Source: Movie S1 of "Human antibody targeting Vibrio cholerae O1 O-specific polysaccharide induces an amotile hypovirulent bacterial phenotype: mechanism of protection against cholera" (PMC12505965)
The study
The authors expose V. cholerae O1 to a human monoclonal antibody against the O-specific polysaccharide (OSP) of its lipopolysaccharide and test what this does to the bacteria. V. cholerae has a single polar flagellum, sheathed by outer membrane, so OSP coats both cell body and flagellum.

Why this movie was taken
It is part of the motility experiments, using high-speed fluorescence video of individual bacteria in liquid medium with a very low concentration of anti-OSP antibody (exact value not given for this movie). The strain is MA042, a C6706 derivative with cysteine-modified flagellins, mScarlet-I expression and cheY3 deleted. Red should be mScarlet-I in the cell; green should be Alexa Fluor 488 maleimide on the flagellum. The two colours were recorded simultaneously through an image splitter with epi-illumination. A white circle is drawn on the frames; its meaning is not stated, but it probably marks a cell of interest. Scale bar 5 µm. Frame interval not stated; 133 frames.

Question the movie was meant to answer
How do the cell body and flagellum of single bacteria behave over time with the antibody, and is surface attachment involved?

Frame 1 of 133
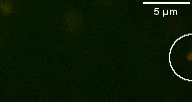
Each V. cholerae cell here is a swimmer driven by one polar flagellum. In other work, a sodium-powered motor at its base turns the helical filament, which pushes the curved body forward while the body counter-rotates. CheY3 is the response regulator that makes the motor reverse, so this cheY3-deleted strain should swim smoothly, and any stop or abrupt turn is unlikely to be a normal chemotactic reversal. mScarlet-I reports the cytoplasm, and Alexa Fluor 488 maleimide reports the flagellin core inside the membrane sheath. Because OSP coats both sheath and body, a bivalent antibody could in principle bridge flagellum to body, or one cell to another, and it might also promote sticking to glass. The experiment asks whether a swimming cell changes its behaviour, and whether that needs a surface.

At this moment the cell of interest is only just entering the field: a small mScarlet-I spot sits within the circle, cut off by the field boundary, with no flagellum resolved. Nothing yet shows whether it is swimming or how its flagellum is held. The dim, diffuse glows elsewhere are probably other bacteria well above or below the focal plane, which would fit cells suspended at different depths in the liquid.

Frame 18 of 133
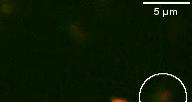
The circled *V. cholerae* is swimming freely as a pusher, its polar flagellum thrusting from behind. Once the whole cell is in view, the mScarlet-I body leads and the flagellin signal trails from its rear pole. Its path curls continuously in one sense, and by frame 18 both heading and flagellum have swung through roughly half a turn, so the cell is heading back toward the edge it came from. It covers about 0.5-0.6 µm per frame, with no stop or backward run. This fits a motor turning steadily in one direction, as expected without CheY3.

Both signals blur as the cell curves, so it is probably changing depth rather than gliding along glass. Drag near a surface, or a slightly off-axis flagellum, could bend the path this tightly; an antibody effect cannot be told from these. No flagellum-to-body tethering is visible, although the blur could hide a partial bend. A brighter, sharply focused body shows briefly at the field's edge around frames 13-14 and again at frame 18. If it is one cell it moved nearly 2 µm per frame and passed the circled cell just outside the field, so I can say only that the two do not touch while both are visible.

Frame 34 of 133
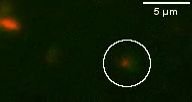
The circled *V. cholerae* keeps pushing from behind and turns through another 150-180°, so since entering it has closed nearly a full loop and again heads across the field. Its flagellum swings around with the rear pole and stays opposite the direction of travel, so the filament is still working as a propeller and shows no sign of being strapped along the body. It covers about 0.35-0.45 µm per frame in the tightest part of the turn and about 0.6 µm per frame as the path straightens, then drops to about 0.3 µm in the last step. The body looks rounder and blurrier while slow, so tilt in depth could explain part of this without a change in motor speed.

The sharply focused neighbour is also a swimmer: it covers 1.3-1.8 µm in each frame, flagellum trailing, and leaves by frame 23. The circled cell is therefore about three- to fourfold slower in projection. Partial antibody drag or a bent flagellum could cause this, as could surface drag or cell-to-cell variation. The loop, only 1.2-1.5 µm in radius, could recall the circular near-surface orbiting described for *V. cholerae* (PMC8282333), but one loop is little evidence and there is no sign of attachment. Another body has entered at the far edge; whether it is the same neighbour is unclear.

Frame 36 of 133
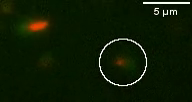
The newly entered *V. cholerae* is a fast pusher: its mScarlet-I body leads, its flagellin signal trails from the rear pole, and it advances about 3 µm in two frames, roughly 1.5 µm per frame. Its long axis swings about 30° while the flagellum stays behind. That could be the wobble of a curved body counter-rotating against its filament, or the start of a turn; two steps cannot separate them.

The circled cell still swims with its flagellum trailing, but covers only about 0.5 µm, so the roughly sixfold gap in projected speed persists. Both cells share the same medium, so the antibody at this dose has not arrested every swimmer. Uneven antibody binding could explain the difference, as could tilt in depth, surface drag or intrinsic variation. The blurred glow between them shifts about 1 µm, consistent with another motile cell out of focus rather than an attached one. I see no contact, tethering or sticking.

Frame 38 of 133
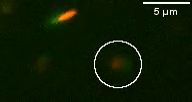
The fast *V. cholerae* keeps pushing at near-constant speed, advancing about 1.6 µm in each frame. Its body axis turns further in the same sense, by about 15-20°, and its path bends with it, so the earlier swing now looks more like a gentle turn than wobble. The flagellin signal sharpens into a streak behind the rear pole, in line with the body. Alexa signal also now coincides with the body. This could be label on the cell, a focus change or part of the filament overlapping it, but the trailing streak and unchanged speed argue against an arrested propeller.

The circled cell advances only about 0.5 µm over both frames, still with its flagellum trailing. Its mScarlet-I signal broadens and dims, so it is probably moving out of focus, which would hide some of its true speed. A blurred bacterium nearby shifts similarly, so slow fluid drift may contribute. No attachment is evident.

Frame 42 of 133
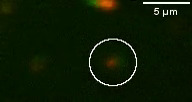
The fast *V. cholerae* is still pushing from behind, but its path changes its sense of curvature. It keeps bending toward the field edge up to about frame 39, then bends back the other way until it runs along that edge, its axis rotating by about 30° with the flagellin signal always at the rear pole. A cell circling against one surface should keep one sense of turn, so this looks more like wandering steering, perhaps from slow rolling of a curved body, or a change in depth. The flagellin signal first sharpens into a straight streak, then blurs along with the widening mScarlet-I body. The projected steps fall from about 1.3 to 1 µm per frame. Tilt in depth probably accounts for part of this, and clipping at the edge makes the last steps and angles uncertain.

The circled cell moves only about 0.6 µm over four frames, its flagellum still trailing. The blurred bacterium nearby shifts a similar distance in roughly the same direction, so drift could supply much of this movement, although a dim glow in the far corner stays put, which argues against uniform flow. Weak thrust, or swimming mostly in depth, remains possible. Neither attachment nor flagellum-to-body tethering is visible.

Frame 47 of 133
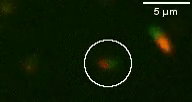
The fast *V. cholerae* is still under full thrust and carries on with the turn it began at the field edge. Its flagellin signal stays behind the rear pole as the mScarlet-I body swings away from that edge, and its heading turns by about another 45°. It covers roughly 1.4-1.6 µm in every frame, so the apparent slowing noted at frame 42 was probably edge clipping or tilt, not a weakening motor. This arc, about 9 µm in radius, is much gentler than the circled cell's early loop and bends opposite to the cell's own path before frame 39. A smooth swimmer near a surface, where counter-rotating body and filament feel unequal drag, should circle in one sense, so surface circling alone does not explain the whole path.

The circled cell creeps only about 0.75 µm over the five frames. Its flagellin signal becomes clearer beside the rear pole, still not folded along the body, so the contrast in speed persists even as focus improves. The blurred bacterium moves a similar distance the same way, so drift could still explain the creep, though the corner glow remains fixed. That continued movement argues against firm attachment of the circled cell, and the two cells do not touch.

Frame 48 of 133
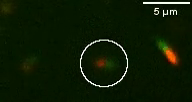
The fast *V. cholerae* is still swimming at full thrust, its flagellum pushing from the rear pole as the body advances about 1.6 µm in one frame, the same pace as before. Its mScarlet-I body and trailing flagellin signal sharpen into one nearly straight line, so the cell has probably levelled out in the focal plane. The flagellin signal now joins directly onto the rear pole, with no sign of folding along the body. Any antibody on its sheath is not visibly disrupting propulsion. The body axis barely turns over this single step, too short an interval to say whether the circling has ended.

The circled cell moves about 0.4 µm body-first, away from its flagellum, and the blurred bacterium perhaps half that. The excess hints at some thrust of its own beyond drift, but blurred positions make one step weak evidence. Its flagellum stays behind the body, and the continued displacement gives no support for attachment.

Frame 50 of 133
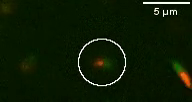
The fast *V. cholerae* is still propelled from its rear pole and now runs almost straight, leaving the field at about 1.4 µm per frame. Its mScarlet-I body and trailing flagellin signal stay collinear and point along the path, with the axis turning only about 5° in two frames, well below its earlier turning rate. Its curvature therefore seems to vary, which weakens the case for steady near-surface circling. The cell may have moved away from a surface, or its flagellar axis may have realigned with the body, though two steps are few. The filament blurs into a short streak, probably because it rotates during the exposure, so its helix cannot be judged.

The circled cell advances body-first by only about 0.2 µm, with the blurred bacterium shifting perhaps half that, so the hint of its own thrust at frame 48 remains weak. Its mScarlet-I body sharpens while the flagellin signal stays behind the rear pole. Better focus without more speed makes blur a poorer explanation for its slowness, but swimming through depth remains possible. Neither folding nor attachment is evident.

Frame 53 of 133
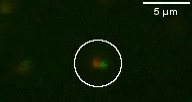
The circled *V. cholerae* is barely propelling itself across the plane. Its body creeps about 0.3 µm in three frames, and the blurred bacterium shifts a similar distance in roughly the same direction. This weakens the hint of extra thrust at frame 48, and drift could account for all of it. The flagellin signal tightens into a brighter, uneven patch against the rear pole while the mScarlet-I body becomes rounder and dimmer. The cell is probably tilting, bringing its flagellum into focus as the body leaves it, so it could still be swimming through depth. A bent or bunched filament, perhaps cross-linked by antibody, could also look compact. However, the signal stays behind the body rather than along it, so tethering is not shown.

The fast cell leaves the field body first, flagellum last, still covering about 1.5 µm per frame. Its propeller shows no loss of function up to its exit. The circled cell's continued creep still gives no support for firm attachment.

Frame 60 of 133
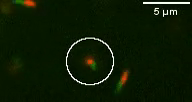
The circled *V. cholerae* reorients with little travel. Between frames 53 and 57 its flagellum swings about 45° while the body creeps only about 0.1 µm per frame; it then largely holds that direction while the body sharpens and moves about 0.5 µm by frame 60. Even in better focus, the mScarlet-I body looks short and round beside its rod-shaped neighbours, so the cell is probably tilted steeply. A small wobble in depth could then look like a large swing. Rotation of a bent or off-axis flagellum, with or without antibody, is also possible. The flagellin signal remains outside the body, so tethering is not shown.

Over the whole interval the circled cell and the blurred bacterium each move about 0.8-0.9 µm the same way, so drift shared by these two could still explain the creep, although the corner glow stays fixed. Brief pivoting could mean transient polar contact with a surface, but the continued displacement argues against firm attachment.

Two well-focused swimmers enter separately, bodies first and flagella trailing, at roughly 1-1.4 µm per frame. Propulsion therefore remains effective in some cells in this same medium.

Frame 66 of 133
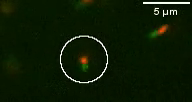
The circled *V. cholerae* is still reorienting with little net travel, its flagellum not producing effective thrust in the plane. Its flagellin signal swings slightly one way, crowds onto the short body around frames 62-63, then sweeps about 50° the other way and holds beside the pole. That fits a steeply tilted cell precessing, perhaps around a bent or off-axis flagellum that may still be turning. Antibody bridging flagellum to body could produce such a bend, but projection alone could cause the brief overlap, and the signal separates again. The body shifts about 0.6 µm, increasingly sideways to its flagellum. The blurred bacterium moves less than half as far, so shared drift no longer covers all of it, and off-axis thrust may contribute. The displacement argues against firm attachment.

The nearby swimmer passes without contact at about 1.2 µm per frame, blurring and refocusing with its flagellum trailing. The other swimmer keeps about 1 µm per frame while leaving. Their projected paths curve in opposite senses, so circling against one shared surface cannot explain both turns.

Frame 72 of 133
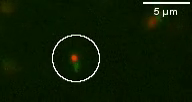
The circled *V. cholerae* keeps wobbling without useful thrust. Its body slides about 1 µm in six frames, almost at right angles to its flagellum, so it is being carried or nudged sideways rather than pushed. The blurred bacterium moves only about 0.2 µm, so uniform drift cannot account for the slide; off-axis thrust could contribute. The mScarlet-I body lengthens, briefly tilts against the flagellin signal at frame 70, then rounds up again. Tilt alone cannot kink a straight body and filament, so this favours a bent or off-axis flagellum, although body curvature and blur limit the angle. Antibody bridging is one possible cause, but the flagellum remains outside the body. The continued displacement argues against firm attachment.

The nearby swimmer makes a tight, nearly complete U-turn, about 1 µm in radius, at roughly 0.6-0.9 µm per frame. Its flagellum swings round behind it throughout, so this is steering under forward thrust rather than motor reversal. It blurs as it turns, so the turn probably includes motion in depth.

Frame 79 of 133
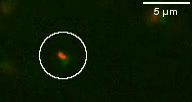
The circled *V. cholerae* is levelling out and creeping more along its own body axis, with its flagellum joined at an angle to the trailing pole. The mScarlet-I body lengthens from a round spot into a short rod, while the flagellin signal leaves its rear end steeply off-axis, most clearly at frames 75-77. The longer body makes this kink more convincing than at frame 72, favouring a bent or off-axis flagellum. Antibody bridging near the pole could hold that bend, but it is not shown. By frame 79 the flagellin signal is shorter and fainter, probably tilted out of focus.

The cell covers about 1.3 µm in seven frames, while the blurred bacterium barely moves. Some weak thrust of its own therefore seems likely, and firm attachment unlikely. Its body stays sharp throughout, so steep swimming through depth is a poor explanation for the low speed here.

The nearby swimmer loops through roughly 310° at about 0.6 µm per frame, its flagellum swinging behind throughout. Such tight looping also suggests off-axis thrust, so impaired steering may not be unique to the circled cell.

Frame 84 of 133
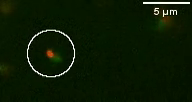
The circled *V. cholerae* is regaining weak forward thrust, and its wobble suggests that the motor is still turning. It advances about 1.25 µm in five frames, slightly faster than before. The blurred bacterium shifts less than half that in a similar direction, so drift could contribute. The mScarlet-I body flips from oblique to nearly perpendicular to its path, looks round at frame 82, then lies closer to the path at frame 83. The flagellum changes direction less, staying behind and ending nearly in line with the body. A curved body counter-rotating around an off-axis flagellum would wobble like this, making the apparent kink vary with viewing angle. The earlier steep angle is therefore weaker evidence for a fixed bend, and antibody bridging remains unproven. Continued travel argues against attachment.

The neighbour turns through roughly another 245°, flagellum trailing, at about 0.7 µm per frame. Its repeated tight looping, about 50° per frame in one sense, suggests persistent steering asymmetry under forward thrust, without touching the circled cell.

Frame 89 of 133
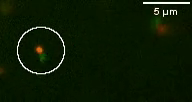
The circled *V. cholerae* is still pushing weakly while its body rolls about a bent or off-axis flagellar junction. The mScarlet-I body lies roughly along its path at frames 85-86, stands nearly crosswise at frame 87, then appears round. The flagellum stays near the trailing pole, but its angle to the body switches sides between frames 85 and 87. An oblique junction rotating as body and filament counter-rotate would do this, which supports the wobble reading from frame 84. The unknown frame interval prevents a rotation rate.

It advances about 1.25 µm in five frames, unevenly, again arguing against firm attachment. When the body rounds up, some Alexa signal overlaps it. Tilt could bring the flagellar base over the body, as could body-bound label, so this is not proof of antibody tethering.

The neighbour loops through roughly another 270° in the same rotational sense, flagellum trailing wherever it can be resolved. Its steering bias therefore persists under forward thrust.

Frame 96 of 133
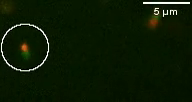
The circled *V. cholerae* is travelling almost sideways to its flagellum, so thrust along the filament cannot by itself explain its motion. It covers about 1.6 µm in seven frames, about as fast as before, while the flagellin signal stays beside the body, roughly 70° off the line of travel. This weakens my simple "weak pushing" account from frame 89. Shared drift is a poor substitute, because the neighbour's loops have stayed centred on nearly the same place and the corner glow has not moved, although flow could differ with depth. Off-axis thrust from a misaligned flagellum fits better, as the cell has kept nearly one direction while its flagellum pointed several ways. The mScarlet-I body looks mostly round, but at frame 95 it lengthens obliquely, with the flagellum meeting its rear end at a clear angle. The apparent kink is gone by frame 96, which fits a rolling, misaligned junction. Antibody bridging could hold such an angle but is not shown. Steady travel again argues against attachment.

The neighbour turns through roughly another 300° in a loop about 1 µm in radius, flagellum swinging behind, and slows in projection near the end. Forward thrust with a persistent steering bias still explains it.

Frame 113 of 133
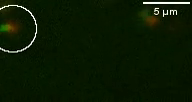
The circled *V. cholerae* first makes its best progress in some time, then nearly stops and pivots. Its mScarlet-I body moves about 2 µm over frames 96-102, increasingly along the body-flagellum axis, so forward thrust probably contributes more than my "almost sideways" reading at frame 96 suggested. Its body blurs abruptly over frames 99-102 while the flagellum behind it stays sharp longer, so it probably noses out of the focal plane as it pushes. From about frame 105 the blurred body shifts only a few tenths of a micrometre, while its flagellum swings through roughly 60° and sharpens. The rear is probably tilting into focus while the body stays out of it, so the stop could be swimming through depth. Transient polar adhesion or off-axis thrust would also allow pivoting; neither attachment nor antibody bridging is shown. Alexa signal overlaps the body, but the filament still projects outward rather than lying along it.

The neighbour completes just over two more loops, each taking about 7-8 frames, with its flagellum behind the body where visible. The loop's centre now shifts by about 1 µm. Such regular turning points to a persistent off-axis thrust or surface-induced bias, with the motor still driving it forward.

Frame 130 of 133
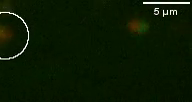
The nearby swimmer loses its travel abruptly. Up to frame 127 it keeps looping at about 0.5-1 µm per frame, flagellum behind, with loops about 0.8-0.9 µm in radius and 6-7 frames each. From frame 128 its mScarlet-I body stays within about 0.2 µm of one spot while the flagellum goes on sweeping around it in the same sense, at least as fast. The motor is therefore probably still turning, but forward thrust has gone or points steeply in depth. A flagellum suddenly bent further, perhaps by antibody bridging, would do this; so could a tilt or capture by a surface. Before the stop the loop's centre had been moving, so it was not tethered then.

The circled *V. cholerae* has almost lost productive propulsion in the plane. Its body moves only about 1.1 µm over 17 frames, mostly after frame 116, and obliquely toward its flagellar side. A pusher's thrust would drive it the other way, so drift or swimming in depth is more likely; a reversal is unlikely without CheY3. The filament is still sharp at the pole at frame 116, then fades and overlaps the blurred body by frames 124-127 as the cell reaches the field edge, so that overlap cannot show antibody tethering. Another swimmer covers about 3 µm between frames 124 and 127, flagellum trailing where resolved, so loss of propulsion is not universal here.

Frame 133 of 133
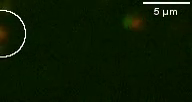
The nearby *V. cholerae* goes on pivoting in place, as it has since frame 128. Its flagellum sweeps about 180° around the body in three frames, while the mScarlet-I body shifts only about 0.2 µm per frame. Roughly 60° per frame is at the fast end of its earlier looping, so the motor is probably still turning, with thrust spent as off-axis torque. My account of forward-thrust looping no longer fits. Since frame 128 the body's centre has stayed almost on the pivot, circling it at less than 0.2 µm, instead of swinging about its front end. A cell lying flat and held by its front pole would carry its centre around that pole, so this favours free rotation with a bent flagellum, possibly held by antibody. Blur and steep tilt mean a hold by the pole under a steeply tilted body cannot be excluded.

The circled cell slips out by about 0.4 µm, its flagellum unresolved as it is cut off by the field edge, so its thrust cannot be judged. Across the movie it lost much of its in-plane propulsion. It paused for about a dozen frames from frame 105 but then moved again, which makes firm surface attachment an unlikely cause. Antibody bridging remains plausible but not shown.

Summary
A polar motor turns each *V. cholerae* cell's sheathed flagellum, which pushes the body while the body counter-rotates. Without CheY3, motor reversals are not expected, and I saw none clearly. Times are frame numbers because the interval is unknown.

The circled cell entered at frame 1 at about 0.5-0.6 µm per frame and swam flagellum-last through nearly a full tight loop by frame 34. It then slowed to about 0.15-0.2 µm per frame, crept through frames 36-53, and pivoted and wobbled through frames 53-72. Weak progress returned during frames 79-102, with the body-flagellum angle changing sides around frames 85-87. It paused and pivoted from about frame 105 to 117, then blurred and drifted out at frame 133.

Other swimmers advanced about 1-1.8 µm per frame, straight or in gentle curves. One entered at frame 58 at similar speed, began tight looping around frames 67-70, made seven to eight loops in one sense, and at frame 128 stopped travelling and pivoted in place. A misaligned flagellum, possibly bridged to the body by antibody, could turn thrust into wobble and turning. Depth tilt and drift also contribute uncertainty.

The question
The movie answers this partly. In the circled cell, body and flagellum kept reorienting relative to each other while travel became weak and erratic. The nearby swimmer went from running to looping to pivoting. No contact between cells was seen at either change. Depth alone does not explain the circled cell's slowness, because its body stayed in or near focus for about 40 frames (59-100) at roughly 0.2 µm per frame. Shared drift does not either, since the neighbour's loops stayed centred while the circled cell crossed the field.

Surface attachment is not needed to explain these changes. The circled cell moved on after its one pause, and the neighbour's looping centre shifted before it stopped. The final pivot was about the body's own centre, not an obviously held front pole. Brief or loose surface contact cannot be excluded, nor can near-surface drag, because depth is unknown. In the companion movie at high antibody concentration, a cell with its flagellum sharply angled to its body also still creeps, about 8 µm over 114 frames, rather than staying fixed.

Flagellum lying along the body was not resolved here. In other work, anti-OSP IgG but not its Fab fragments blocks motility, and electron microscopy showed flagellar tethering with the antibody (PMC7683404). Antibody causation is not shown by this movie, which has no untreated comparison and does not show bound antibody.

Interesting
1. One swimmer lost its travel in two steps while still turning. It moved about 1.2 µm per frame near frame 66 and about 0.7 µm while looping, then fell to about 0.2 µm between frames 127 and 128, rotating at least as fast. Its motor may keep running while thrust becomes off-axis. Elsewhere, antibody left the speed of still-motile cells unchanged, suggesting all-or-none inhibition (PMC8092325); this cell passed through an intermediate. Confidence is moderate for the change, low for the cause. Three-dimensional tracking while adding IgG, Fab or control antibody would test whether bivalent bridging is needed.

2. The circled cell's body-flagellum angle switched sides, most clearly at frames 85-87, and a cell in the high-antibody movie does the same more clearly. An oblique junction may be rolling with the cell. Confidence is moderate, because tilt can mimic it. Faster imaging at several depths, with labelled antibody, would show whether the bend is real and whether antibody sits there.

3. Cells in the same medium differed greatly: some swam straight while others wobbled or looped. Antibody loading or OSP exposure may vary, though intrinsic motility could too. Confidence in the difference is high, in the cause low. Bound antibody and speed could be measured per cell, alongside untreated and OSP-deficient cells.

